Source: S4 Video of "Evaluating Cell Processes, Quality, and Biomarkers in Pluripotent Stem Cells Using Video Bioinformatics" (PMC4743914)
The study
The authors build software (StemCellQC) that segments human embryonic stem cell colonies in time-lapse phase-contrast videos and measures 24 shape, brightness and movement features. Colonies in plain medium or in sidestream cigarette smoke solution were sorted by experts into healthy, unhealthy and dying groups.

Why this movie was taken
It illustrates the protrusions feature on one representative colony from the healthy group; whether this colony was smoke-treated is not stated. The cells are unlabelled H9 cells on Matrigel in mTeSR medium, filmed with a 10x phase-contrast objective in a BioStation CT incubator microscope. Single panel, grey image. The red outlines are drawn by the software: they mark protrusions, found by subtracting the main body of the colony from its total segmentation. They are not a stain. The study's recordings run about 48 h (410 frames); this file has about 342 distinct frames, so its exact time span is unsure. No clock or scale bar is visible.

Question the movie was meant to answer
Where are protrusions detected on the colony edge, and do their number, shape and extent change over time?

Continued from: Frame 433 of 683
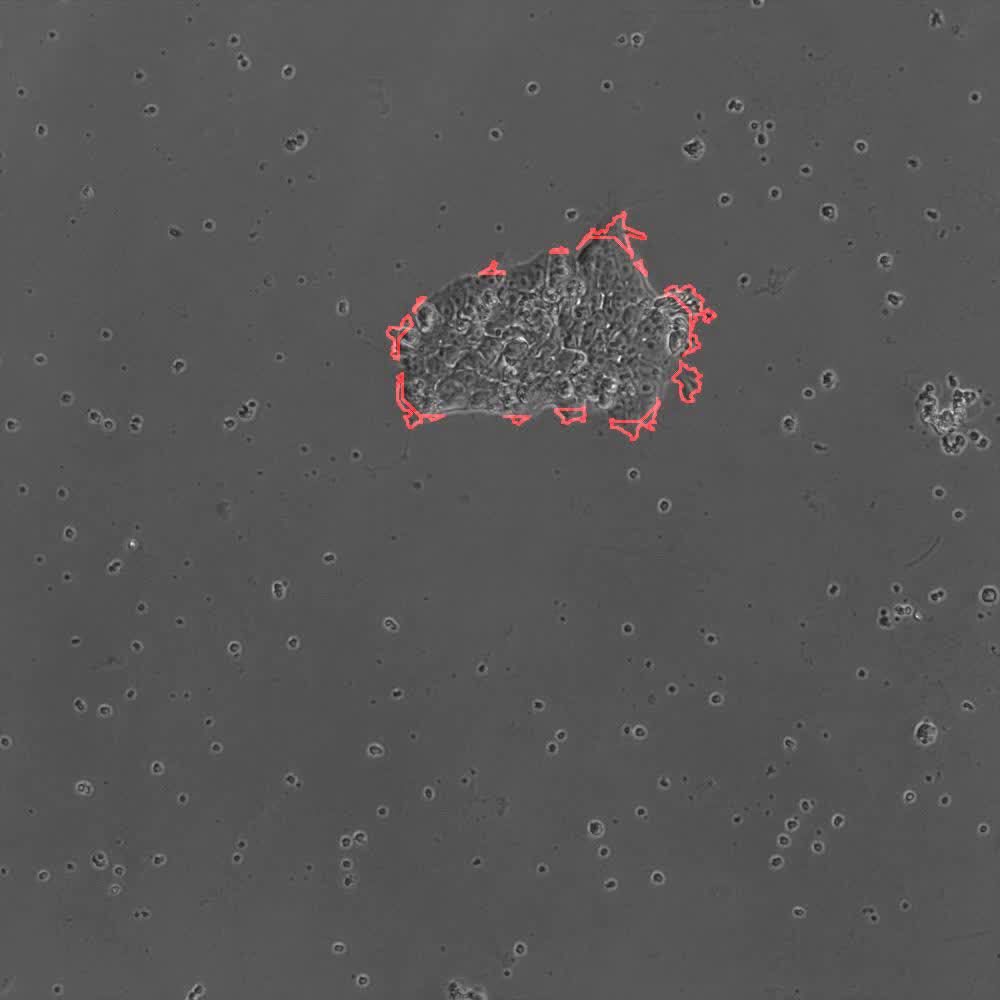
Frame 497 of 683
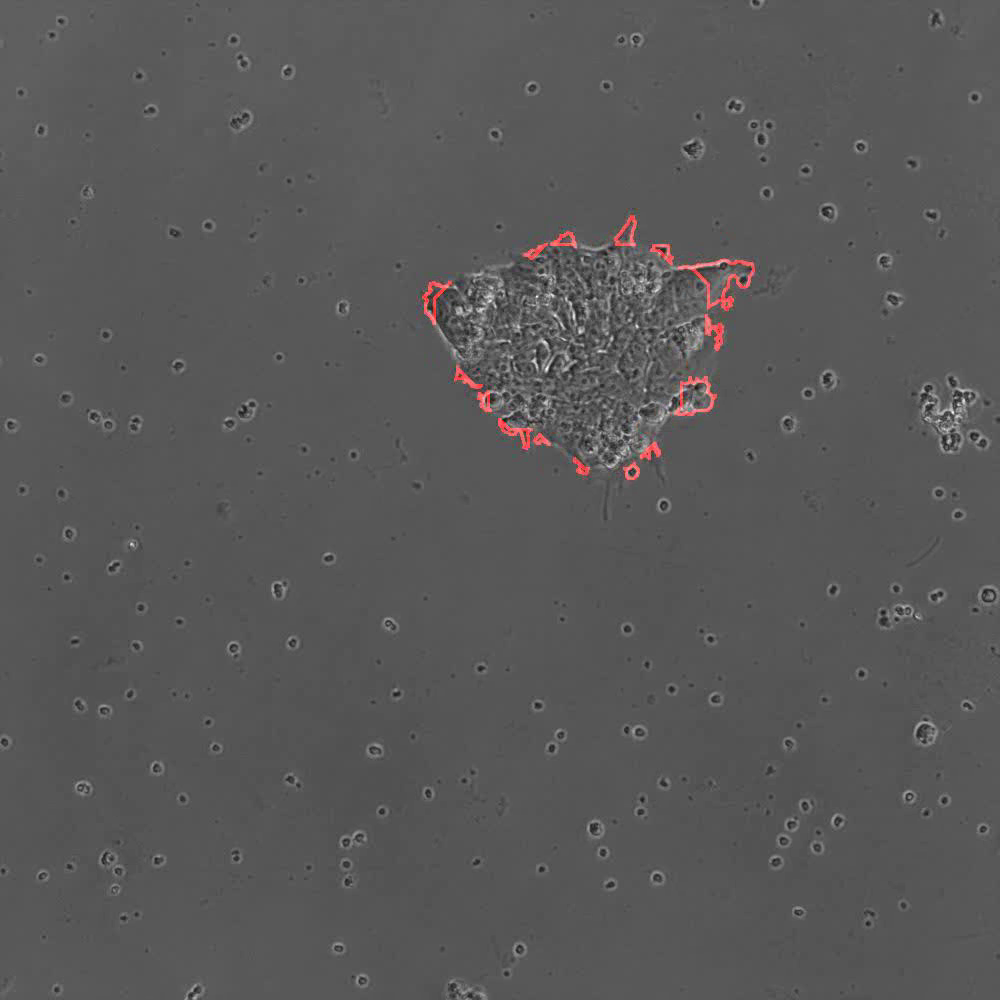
The colony turns its upper lobe into a new pulling corner and becomes a triangle. The lobe first sends out a long spike, which soon collapses into a blunt edge. A second extension then grows from the corner nearer the old front, broadens with unmarked fine processes beyond it, narrows to a taut spike, and finally shortens as the front beside it fills out with a thin lamella. The rear tapers and moves inward, while refractile cells gather at a new lower corner. The diagonal rim between these corners is drawn smooth and concave before protruding again, probably as local adhesion and protrusion oppose actomyosin tension. Fine processes beyond the lower corner may be retraction fibres or filopodia.

The refractile bulge at the old front shrinks, and the advancing rim largely encloses it, so at least some of these cells probably reflatten or are overtaken rather than shed. Another rounded cluster projects nearby and is again outlined, so protrusion extent remains a mixed measure.

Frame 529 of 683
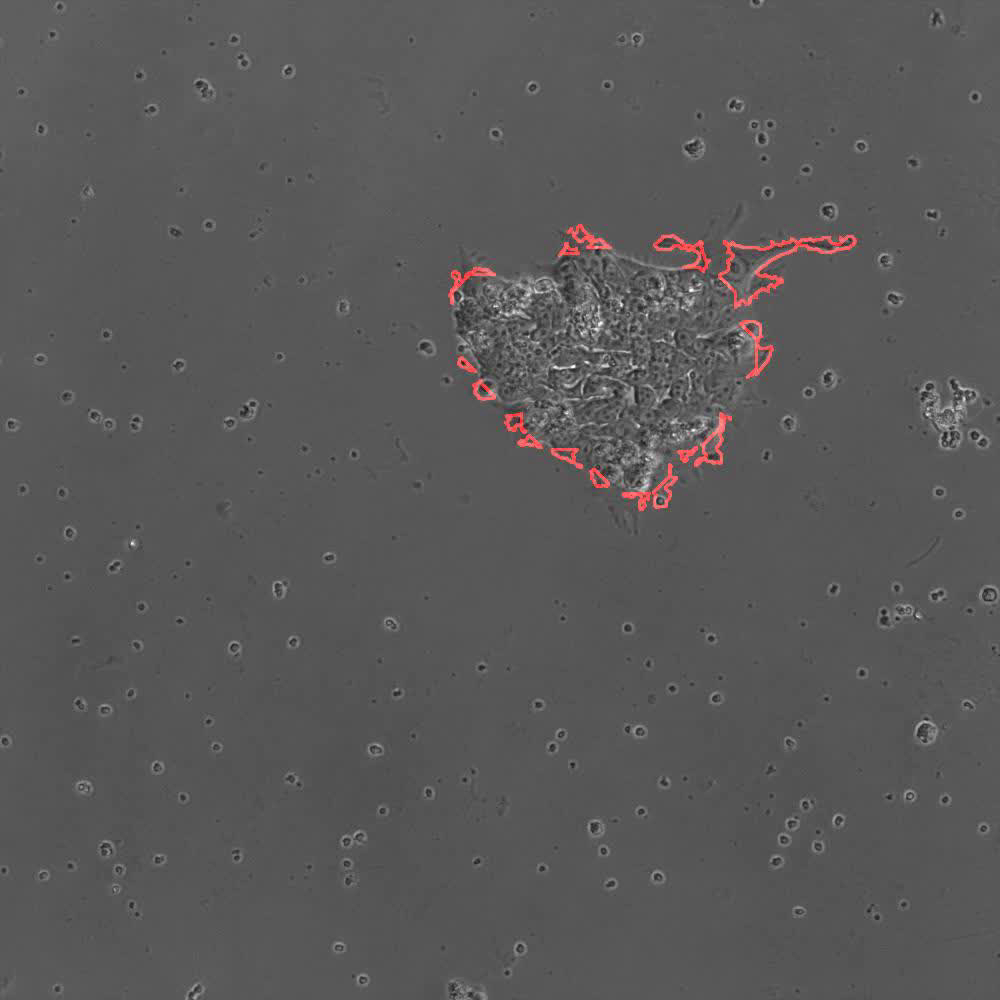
The colony expands abruptly, covering about a fifth more area, while its upper front corner turns repeated probing into one long process. The increase is too quick to be mainly growth, so cells are probably flattening and spreading. The earlier spike collapses to a stub and fine, mostly unmarked processes fan out. Late in the interval a slender arm extends far beyond the rim from a flat, triangular region that looks like one or two leader-like cells. The sheet beside and below this corner also advances while the rear moves inward. The upper rim bulges mid-way as a domed lobe, with a bright cleft toward the rear and a concave edge toward the front corner, as expected where tension and outgrowth meet. Bright interior ridges lose their mostly crosswise order and some now run roughly toward the front, so any realignment is partial.

The lower corner also moves outward behind its shifting fine processes, so at least some are probably filopodia or lamellar ribs rather than the retraction fibres I considered.

At the rear, a process flares and withdraws. A small body first outlined at the rim stays put and ends up free as the edge retreats; it may be a shed cell or debris the rim touched. The outlines thus mix true extension, cell bodies and contacts.

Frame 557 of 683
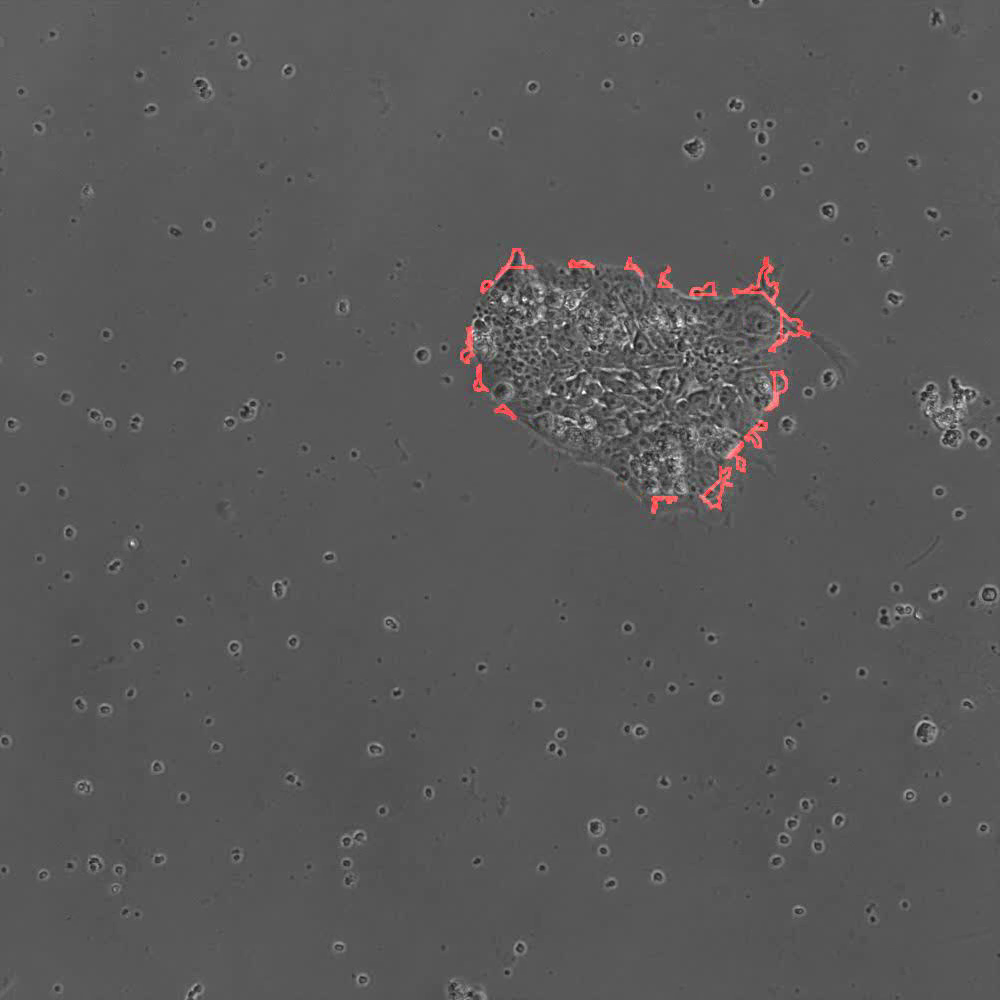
The colony's front corner does not convert its long arm into sheet advance: the edge cells lose that hold and re-aim. The arm first thins until the software stops outlining it, though it is still there, then disappears. The same flat, leader-like region puts out a shorter, thicker process, then a spike pointing away from the upper rim, and finally a fan of fine, mostly unmarked processes toward the lower front. The corner settles against the sheet as a broad, flat cell with what looks like a visible nucleus. Probably adhesions at the arm's tip failed under actomyosin tension while Rac- and Arp2/3-driven protrusion restarted elsewhere on the same cell.

The sheet shifts modestly toward the lower front as the rear and upper rim draw in and the lower corner slides forward and broadens. Interior ridges now run mainly along the front-rear axis, consistent with pull through the sheet.

A rounded cell at the rear's lower flank moves inward with the rim and loses its outline, so it is probably attached to the colony; that outline's loss is not a retraction.

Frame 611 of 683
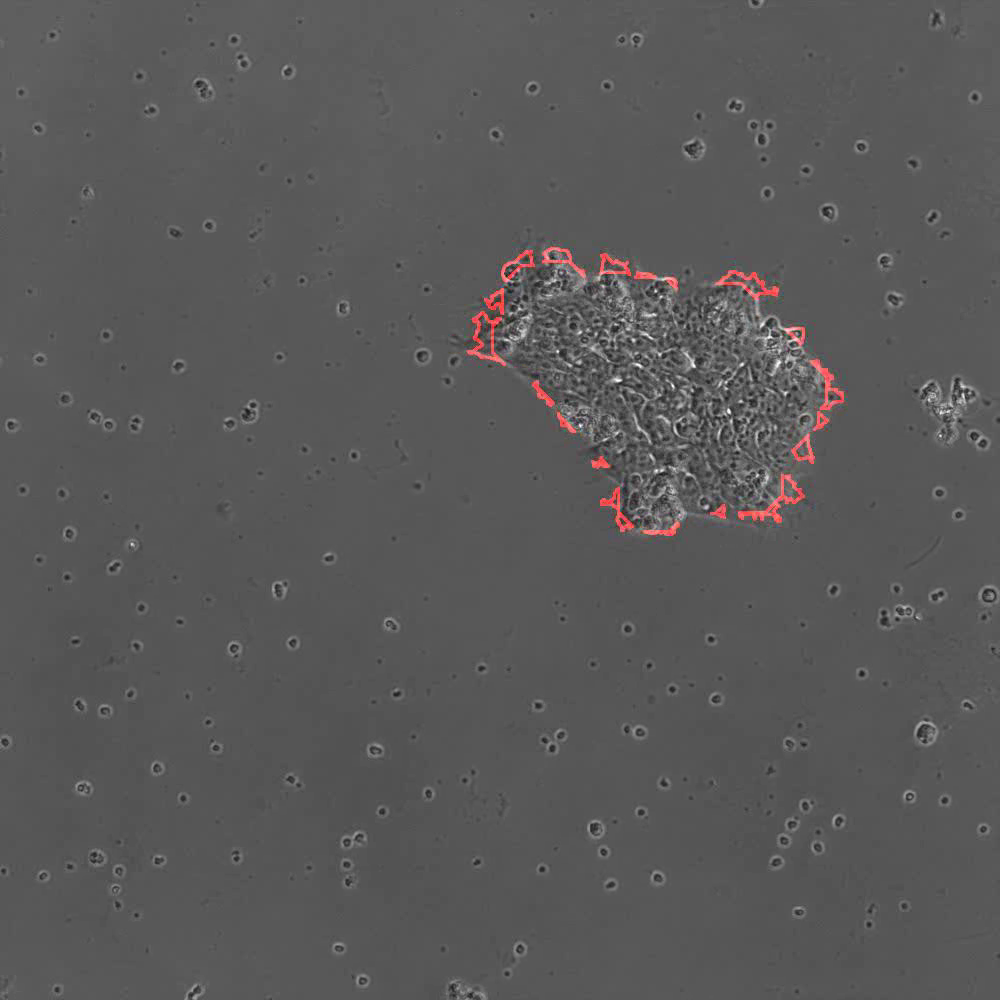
The colony turns its lower front into a broad advancing face and fans out, instead of relying on one leader corner. The edge between the former front corner and the lower corner bulges outward under many short protrusions and runs over or around nearby loose bodies. Covered area rises by about 15%, so spreading contributes; division may too. Probably many small lamellipodia now share the traction.

The leader-like corner stays active: it again extends long, fine, largely unmarked processes, which disappear without the sheet following. Beside it a smooth, bright, bowed edge forms, suggesting tension, and refractile rounded cells then appear in the same place.

The rear holds its ground, sending a late spike outward that quickly shortens. The lower rim is drawn concave between the rear and a domed, granular cluster at the lower corner, whose outlines partly mark piled cells. Interior ridges first align diagonally toward the new front, then become shorter and curved as the colony widens, consistent with less uniaxial pull.

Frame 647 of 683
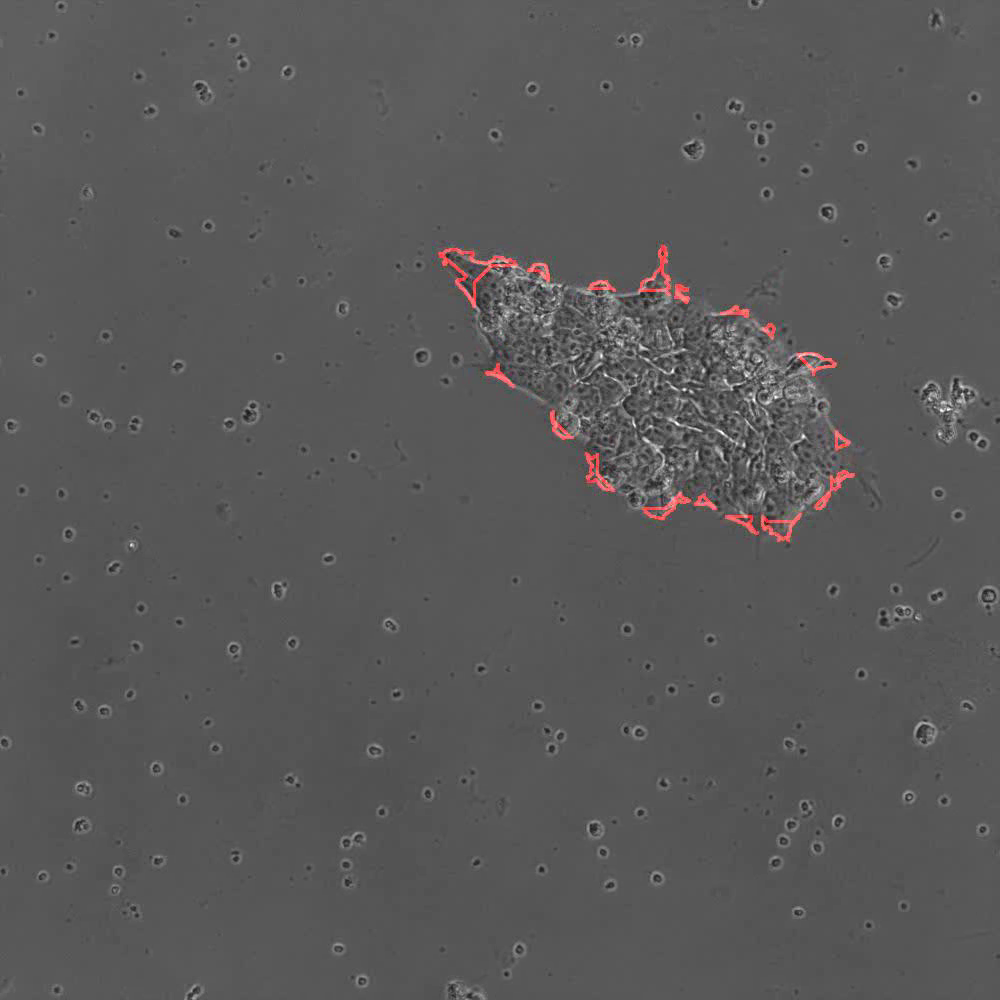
The colony stops fanning out and stretches again, pulling between its old rear and its lower front corner. The rear first rounds up, then abruptly sends out a long arm from its upper edge. Unlike the earlier rear spike, this one does not vanish: it shortens and thickens into a triangular process, so its adhesions probably hold under actomyosin tension. The lower front corner meanwhile edges outward behind short protrusions and long, largely unmarked fine processes.

Between these two poles the flanks draw in. The domed cluster at the lower corner blends into a straighter rim, and the former leader-like corner withdraws, leaving fine processes outside the sheet that are probably retraction fibres. A narrow process nearby survives most of the interval but shortens. Interior ridges become long and run along the new axis, again suggesting that pull aligns the cells.

Rounded cells still carry some flank outlines, and the late beaded spike on the upper rim stands beside one, so it may be a tether rather than outgrowth.

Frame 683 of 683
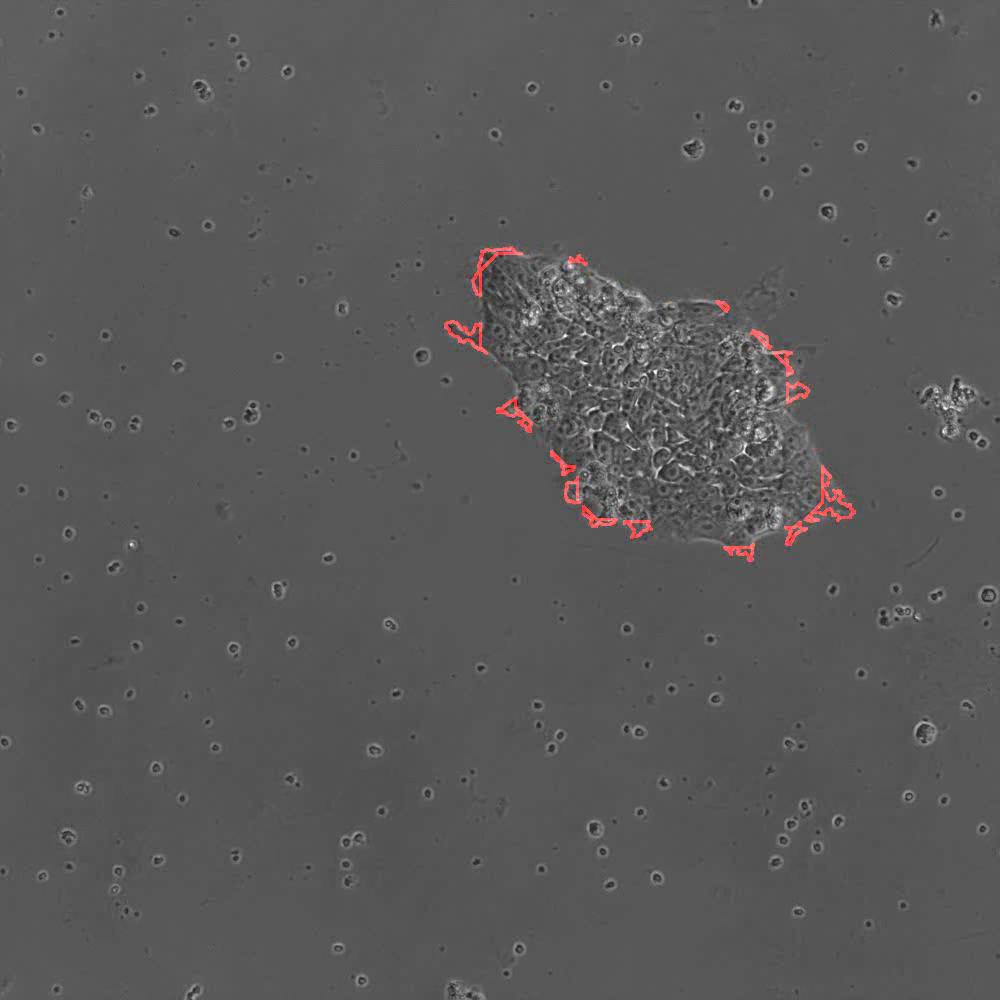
The colony eases its two-pole stretch and widens into a broader oblong, still nearly twice as long as wide. Many small protrusions ring the rim throughout, and even when some corners sharpen their number hardly falls. The rear arm persists most of the interval, then withdraws late into a blunt corner, so the hold I inferred was temporary. A neighbouring rear process lengthens, while the lower front advances modestly and ends with a branched corner. Probably rear adhesions yielded to actomyosin tension as traction spread around the rim. Interior ridges shorten, outline individual cells and lose their common direction, consistent with less uniaxial pull.

The beaded upper spike was not just a tether: it gains a broad base, leans toward the front and gives way to a flat cell margin beside a notch. Fine remnants beyond the upper front stay put, supporting retraction fibres.

Across the movie, protrusions arise almost anywhere but only some lead to sheet advance. The longer edge of the larger colony carries more than twice as many outlines as at the start; the colony remains cohesive, though rounded cells still contribute to some outlines.

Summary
A human embryonic stem cell colony crawls, then expands, as one cohesive sheet. Rim cells extend protrusions, probably actin-driven, onto Matrigel. Adhesions probably hold some of them, while actomyosin draws in the rim between and junctions carry the pull across the sheet; none of these molecules is labelled here. In other human pluripotent colonies a contractile actin fence joins large, stable edge adhesions (PMC6802214); this rim is far more changeable.

The colony first stretches into a tongue, abandons it (by frame 87), then reverses direction (by 173). It becomes a triangle pulling at its corners (259), then an oblong (325–397). It gives up a front spike and starts an upper lobe (433), which becomes a new pulling corner (497). A long leader-like arm then grows (529) and is lost without the sheet following (557). Many short protrusions share the lower front (611), the colony stretches between two poles (647), and it ends as a broader oblong (683). Its centre wanders more than three starting diameters but ends only about one away.

Its area stays flat for the first third, then nearly triples (about 2.9-fold), in steps that are steepest around frames 240–290 and 497–529. Quick steps point to spreading; division probably adds to the total. The study's other healthy colony (S3) also stays small for the first third, then expands. Elapsed time is uncertain because no clock is shown.

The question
Protrusions are detected almost anywhere on the rim, but the larger ones favour corners and lobe tips, while straight or concave sides have fewer (frames 1, 259, 433). Part of this pattern may come from the method: subtracting a main body can also mark a narrow lobe or sharp corner, as when the whole tongue is outlined (39–59).

Number rises: about 5–6 separate outlines per frame early and about 14 late. Most of this follows the longer edge; the density along the edge rises only modestly. Extent changes the other way relative to size: outlined area falls from over a quarter of the colony's area early, when the tongue dominates, to about an eighth late. Shapes range from short ragged fringes to spikes, fans and long arms (397, 529, 647). A shift from many small protrusions to fewer at corners is clear only in the first stretch (1–87); later corners are added to a busy rim. Outlines turn over fast: on average about half the outlined area is still outlined two distinct frames later, and a quarter after ten, although movement of the sheet and uneven detection contribute.

The movie therefore answers the question for location and change, but absolute number and extent are not reliable: outlines miss fine processes (373, 433, 557) and include rounded cells or contacts with loose bodies (259, 433).

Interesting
1. Long arms often fail while broad, ragged fronts more often precede sheet advance (frames 529–611): area is flat while the arm is lost and rises about 15% as the broad face advances. Shared traction may move the sheet better than one leader-like cell. In other epithelia, followers pull on future leaders and a leader's territory is limited by how far force is transmitted (PMC6110746). Confidence is low to moderate, from few events in one colony. Traction force microscopy with labelled actin and paxillin, plus laser ablation of leader-like cells, could test this.

2. Interior streaks and ridges tend to lie along the long axis when the colony is stretched (325, 647) and lose order as it widens (683), but the alignment is weak. Around frames 433–481 they instead run toward the new upper corner while the colony is still longer the other way, so they may follow current pull rather than overall shape. Focus and crowding also affect phase contrast. Confidence is moderate for the tendency and low for the cause. Labelled membranes with junction stress mapping, before and after blebbistatin or E-cadherin blocking, would help.

3. Rounded cells at the rim are sometimes carried inward or enclosed instead of shed (259–325, 433–497). The body abandoned with the tongue is met again and taken just inside the rim, still rounded (by 325). Such bodies may be reflattening, dividing or dying cells, or bodies the sheet overran. Confidence that some are enclosed is fairly high; their fate is unknown. Tracking with a histone reporter and a live caspase sensor would separate these.

